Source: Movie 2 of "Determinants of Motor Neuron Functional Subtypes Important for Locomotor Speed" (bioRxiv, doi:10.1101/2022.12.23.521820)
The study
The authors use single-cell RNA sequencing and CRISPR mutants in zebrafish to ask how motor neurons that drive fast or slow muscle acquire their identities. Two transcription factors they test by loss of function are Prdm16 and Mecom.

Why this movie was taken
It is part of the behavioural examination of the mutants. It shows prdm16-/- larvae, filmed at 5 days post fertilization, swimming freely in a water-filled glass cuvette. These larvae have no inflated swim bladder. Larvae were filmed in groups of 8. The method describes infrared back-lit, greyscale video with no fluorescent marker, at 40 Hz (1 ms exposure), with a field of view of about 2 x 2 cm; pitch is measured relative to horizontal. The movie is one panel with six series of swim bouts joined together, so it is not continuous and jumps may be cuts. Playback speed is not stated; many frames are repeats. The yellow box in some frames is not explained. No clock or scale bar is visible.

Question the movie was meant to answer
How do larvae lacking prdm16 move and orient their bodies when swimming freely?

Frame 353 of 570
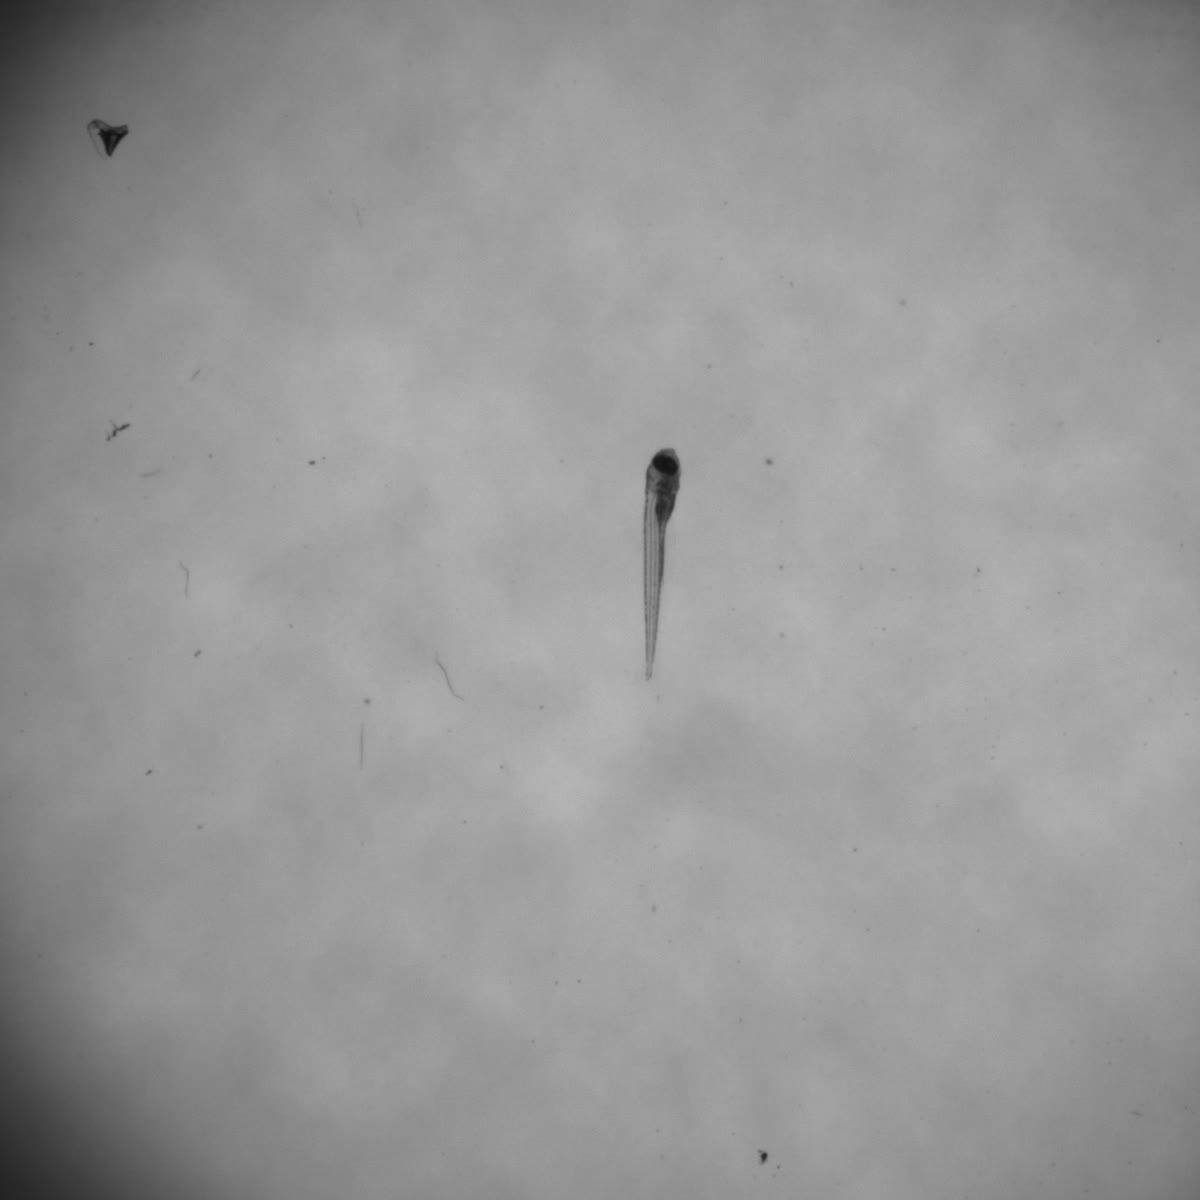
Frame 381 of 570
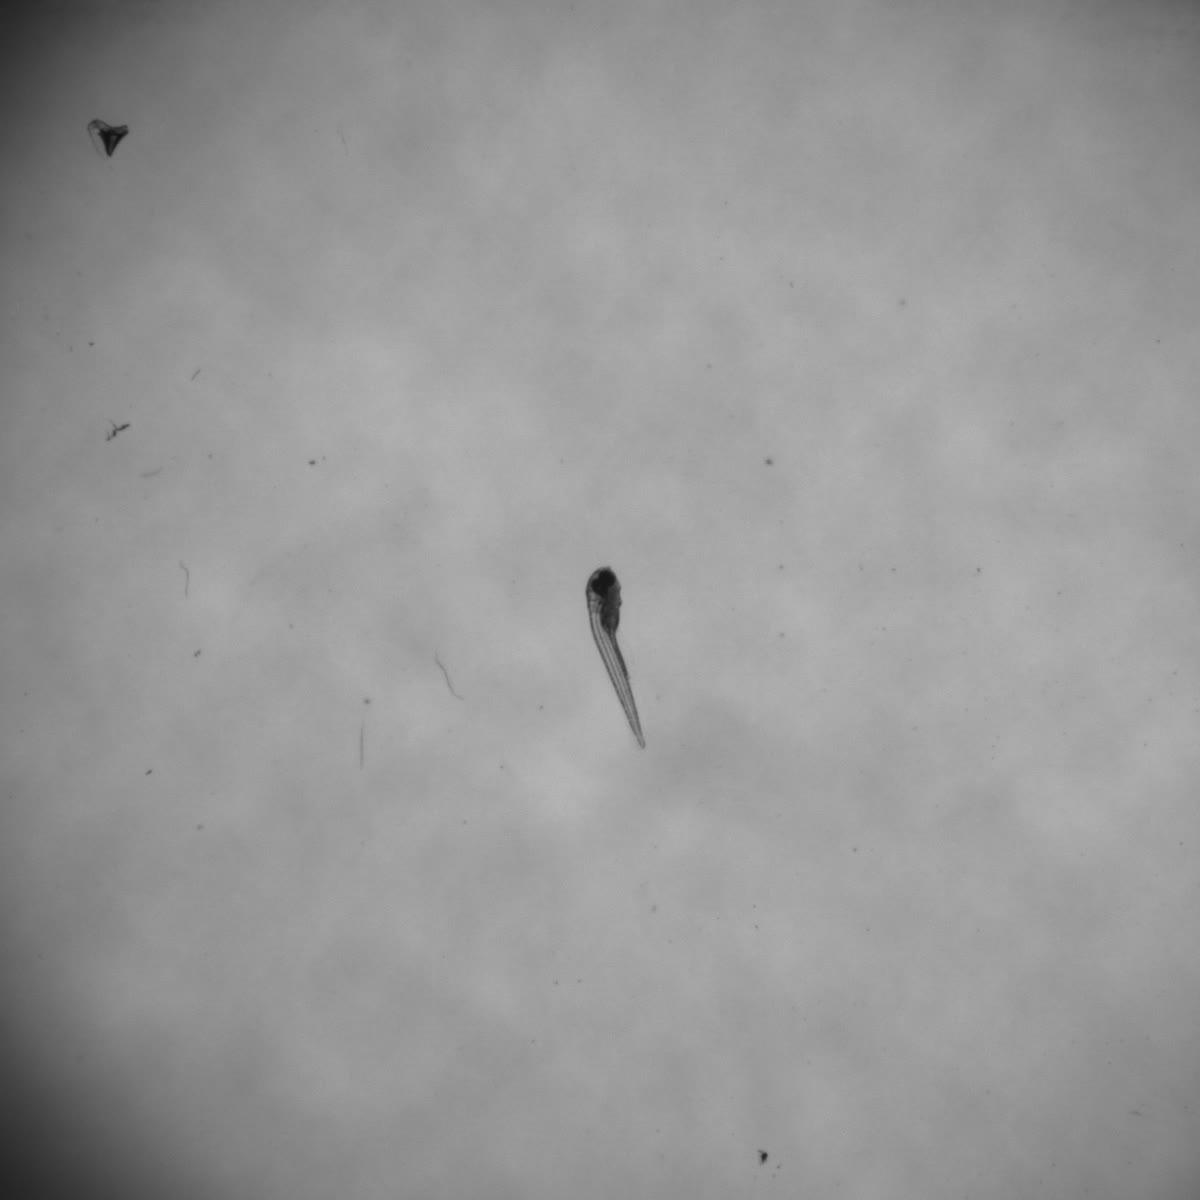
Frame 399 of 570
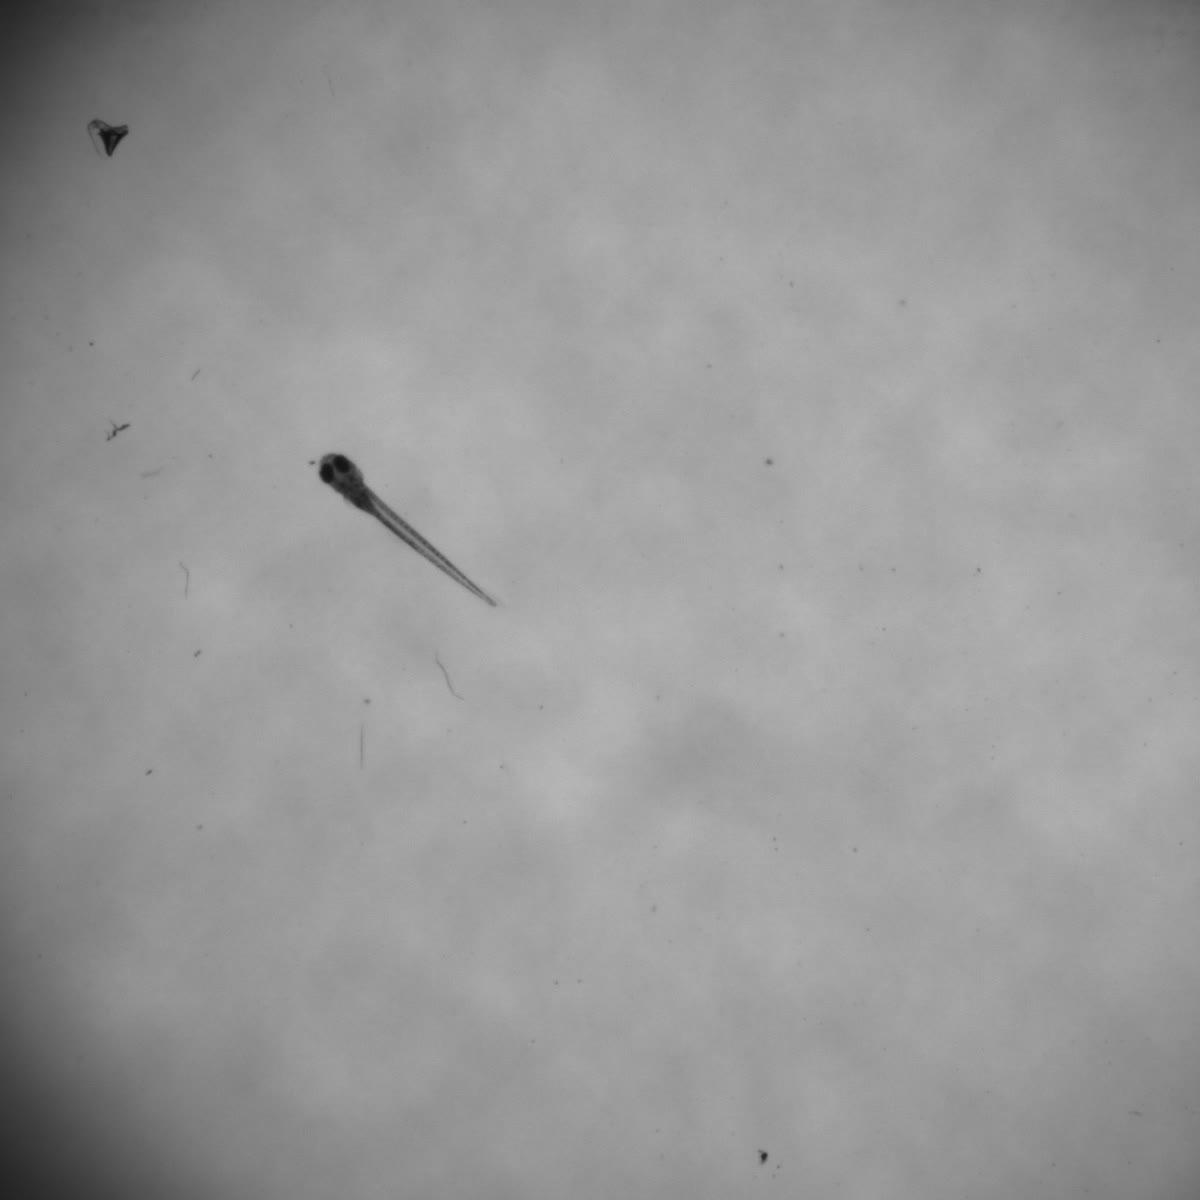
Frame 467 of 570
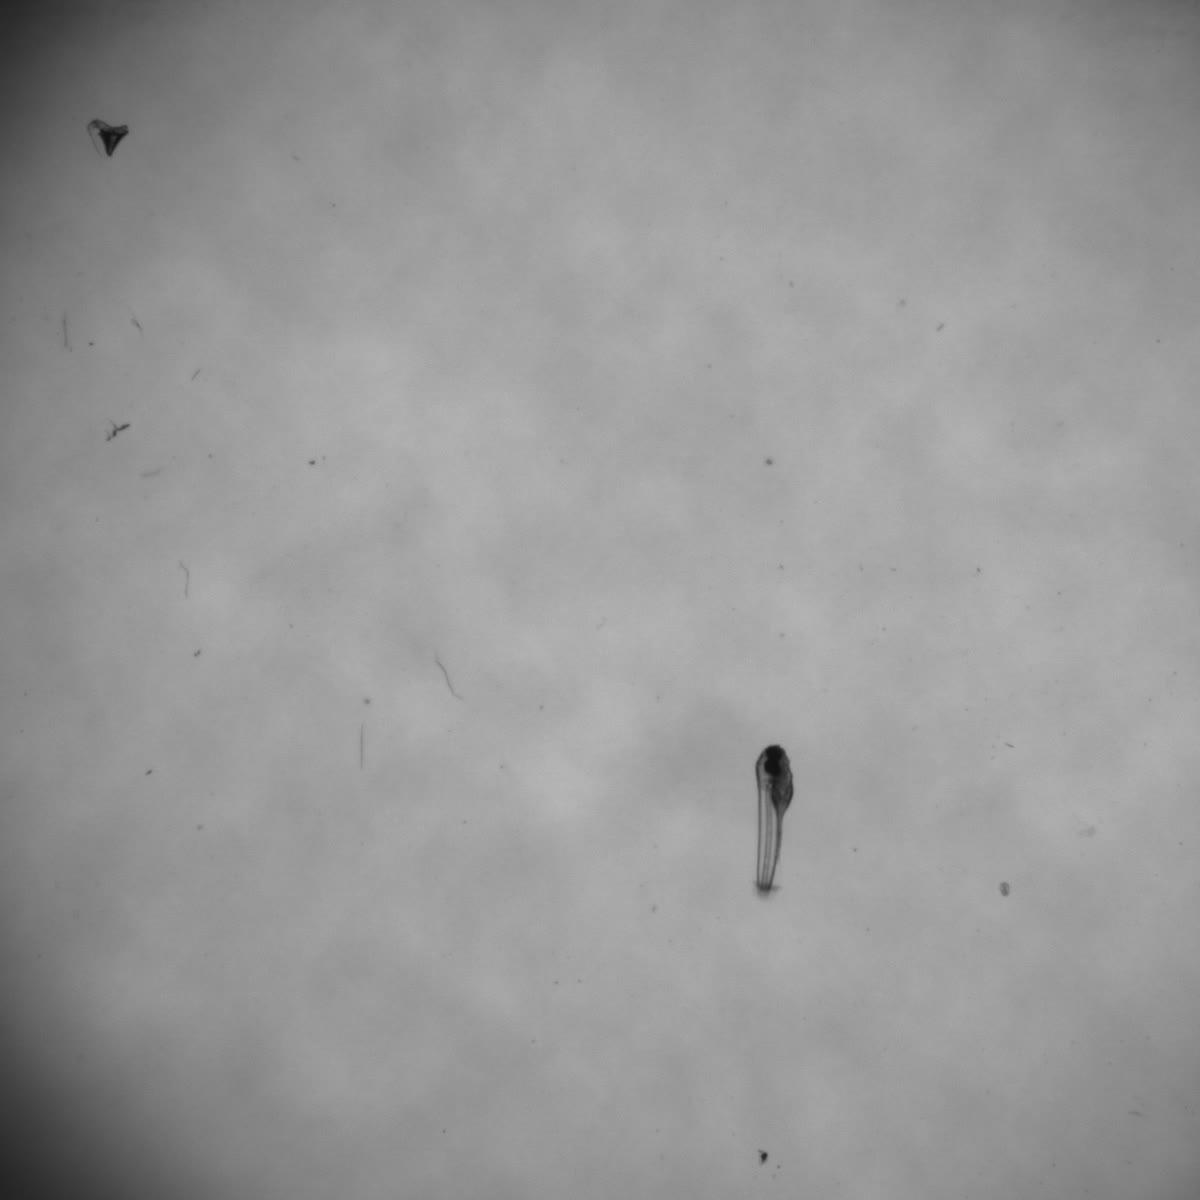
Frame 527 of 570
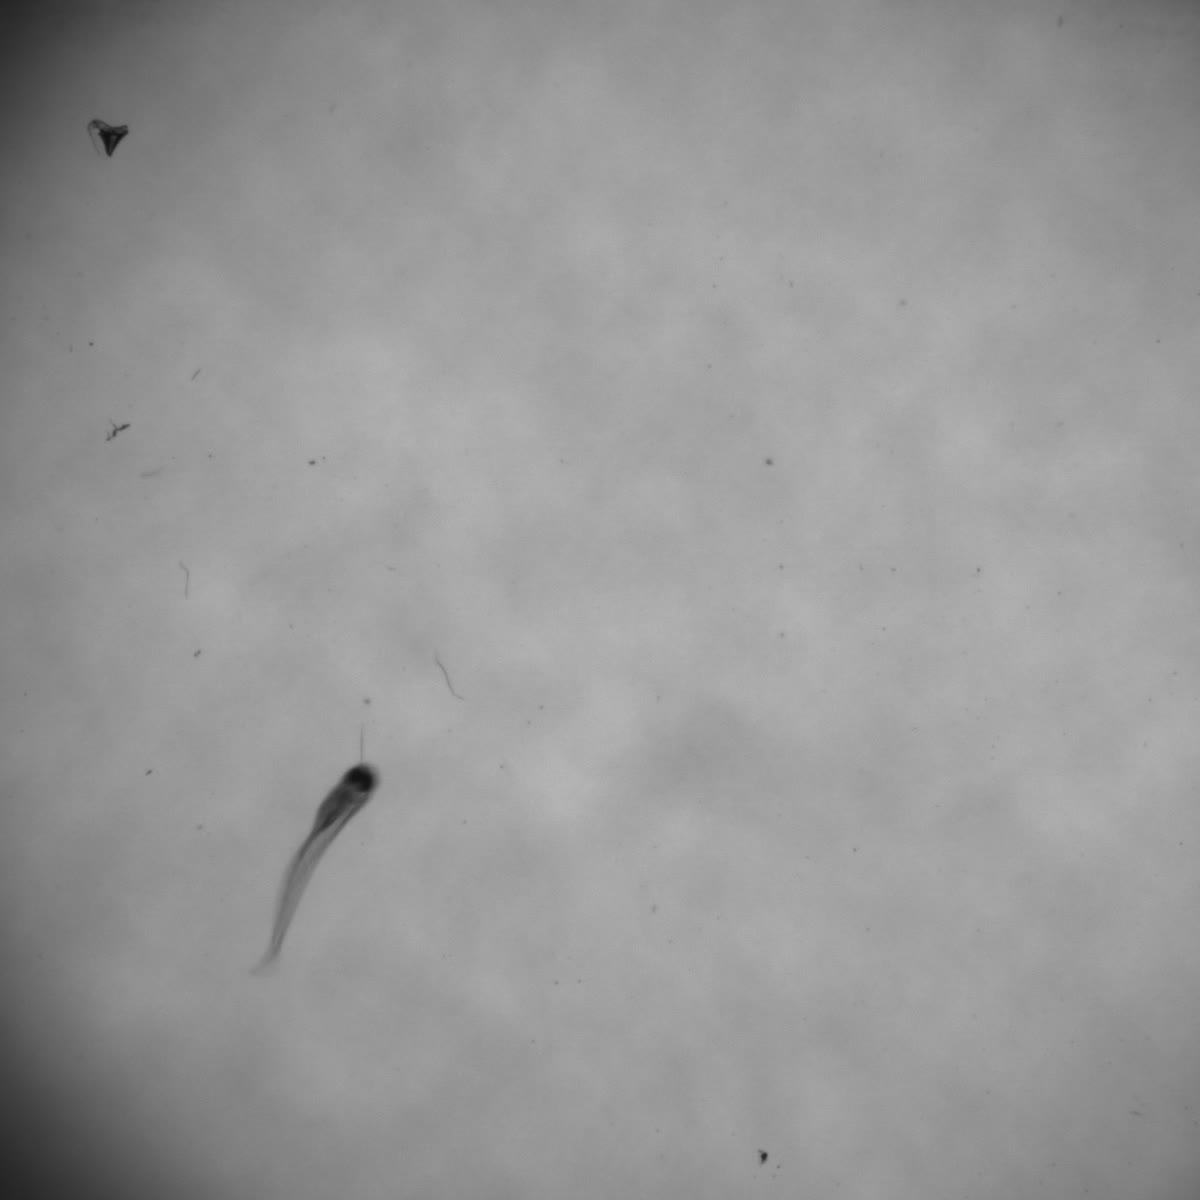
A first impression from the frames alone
Two consecutive backward somersaults starting from a normal posture. Seen: the notes trace two full nose-over-back turns, with the belly outward and the back apparently arched inward (frame 430 shows the strongly curved, blurred body). The larva starts level and belly down, so it is not just continuing a steep climb. Established: ordinary larval swimming uses left-right bends and bouts normally stop rotation near horizontal. Inference: a sagittal loop needs dorsal bias, from excess dorsal motor pool drive, missing vestibulospinal braking, or sideways bends in a rolled body. Sinking alone does not predict loops. Looping in a mutant made to study fast and slow motor neuron identity could point to unbalanced dorsal and ventral output.

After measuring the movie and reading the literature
A mutant fish larva somersaults backwards twice
One zebrafish larva lacking prdm16 turns two complete backward somersaults in 13 video frames from a nearly level, belly-down start, a behaviour the authors already name in the movie caption but do not measure or explain.

The cause of these somersaults is untested. A second view, a vestibular test, neural recording or motor-neuron-only rescue would be needed, and none can be had from these files.

What is seen is firm but small. One larva lacking prdm16 makes two complete backward somersaults at frames 428-441, turning 712 degrees in 13 steps, a value repeated by a second tracker. There are no repeated frames or cuts in this stretch. The belly lies outward and the fish is mostly seen from the side, so these are chiefly nose-over-back turns. The back is more concave than at rest in most frames (median 21.5 against 8.1 degrees). However, frame 429 bends the other way, frame 440 is at rest level, and by 441 the fish has rolled. The level, belly-down start is real but brief: five frames earlier the same larva was in a rolled, violent turn that was not dorsal-ward by the shortest path.

The count is two complete readable somersaults in one larva and one of six series. Series 5 and 6 also tumble, but through rolled, end-on or blurred views in which direction cannot be read. An earlier draft said all readable turns were backward; that was too wide and is withdrawn.

Movie 1 gives a clear contrast. None of eight bladderless series, four control and four mecom mutant, contains a somersault; the largest heading changes in 14 frames are 81 and 57 degrees. Absence of a swim bladder alone is therefore a poor explanation. Since mecom larvae also pitch nose-up during bouts and then stop, the simplest inference is that ordinary rotation runs on in a fish with general loss of postural control.

The first reader's dorsal motor-pool idea is neither shown nor excluded. The paper's innervation data do not readily support it: fewer labelled cells reach the most dorsal quadrant, and mecom mutants share that drop without somersaulting. Sideways bends in a rolled body remain possible with one camera.

The source paper reports the core finding. Its Movie 2 caption says prdm16 mutants cannot stay dorsal-up and 'somersault' in the last few series; the text says the defects prevented quantification and cannot be assigned to fast motor neurons. Its swimming plots cover mecom and control only. Balance loss in inner-ear mutants and circling in belladonna are known relatives, but differ in form.

What remains new is only a rotation count and a direction for two turns in one animal, from clips the authors chose. It is an ordinary follow-up detail unless backward bias holds in many fish filmed from two sides.

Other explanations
(a) Dorsal motor-pool overdrive from altered motor neuron identity, about 0.12. For: two consecutive dorsal-ward turns, and a back-concave bend in most frames. Against: opposite bend at the first frame (429); a fast non-dorsal turn by the same larva at 422-423; Fig. 6C shows fewer labelled cells reaching the most dorsal quadrant in prdm16-/- (p=0.000891), and mecom-/- shares this drop without somersaults. Fig. 6B, with relatively more fluorescence in quadrants II-III, does not settle it. Untested here.
(b) Sideways bends in a rolled or twisted body, projected as an arch, about 0.18. For: roll at 421-422 and 441, thin tail at 437-438, coarse 40 Hz sampling. Against: mainly lateral silhouette through 429-440. One camera cannot exclude it.
(c) No swim bladder or sinking alone, about 0.03: 0 of 8 bladderless series loop.
(d) Splice, repeat or tracking artefact, about 0.02: checks.

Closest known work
Nearest: the source preprint 10.1101/2022.12.23.521820 (opened), same movie, names the somersaults. Left as new: only a rotation count and the backward direction of two turns in one larva.
PMC2717804 (opened): belladonna larvae swim in vision-dependent circles; it describes vestibular circler mutants turning several times about the longitudinal or vertical body axis. Same: repeated uncontrolled turning. Differs: not nose-over-back pitch loops.
PMC7874208 (opened): synj1 and inner-ear mutants cannot stay upright. Differs: hair-cell cause; no somersault in passages read.
PMC6783269 (opened): larvae climb by nose-up rotation with fins; utricle mutants lose this coordination. Differs: no loops in passages read.
PMC10849565 (opened): sinking larvae swim more nose-up in the dark. Differs: no loops in passages read.
PMC10006170 (abstract only): roll-righting reflex circuit. Differs: roll, not pitch.

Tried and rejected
Withdrawn from the first draft: 'every readable turn in the movie is nose-over-back'. Recheck: 500-501 is a near-180 deg step (169 or -191), so its sense is unreadable; 516-517 shows the fish in dorsal view and 518 end-on, so it is not a clean pitch turn; 544 is blurred and 545 is in dorsal view; 422-423 goes the other way by the shortest path.
Also corrected: the 191 deg figure for series 2 came from the next series' box frame; without it the maximum is 104 deg, and no second larva is present there. Movie 1 values up to 186 deg came from box frames and a second larva; the gated track gives at most 81 deg.
The series 5 and 6 totals (-468 and -410 deg) are not counted as somersaults: image-plane sums across rolled views and steps up to 176 deg.
A check returned no tracker output and was replaced. Searches returned no report of prdm16 zebrafish balance or of larval somersaults among the results listed, which is weak evidence of absence.

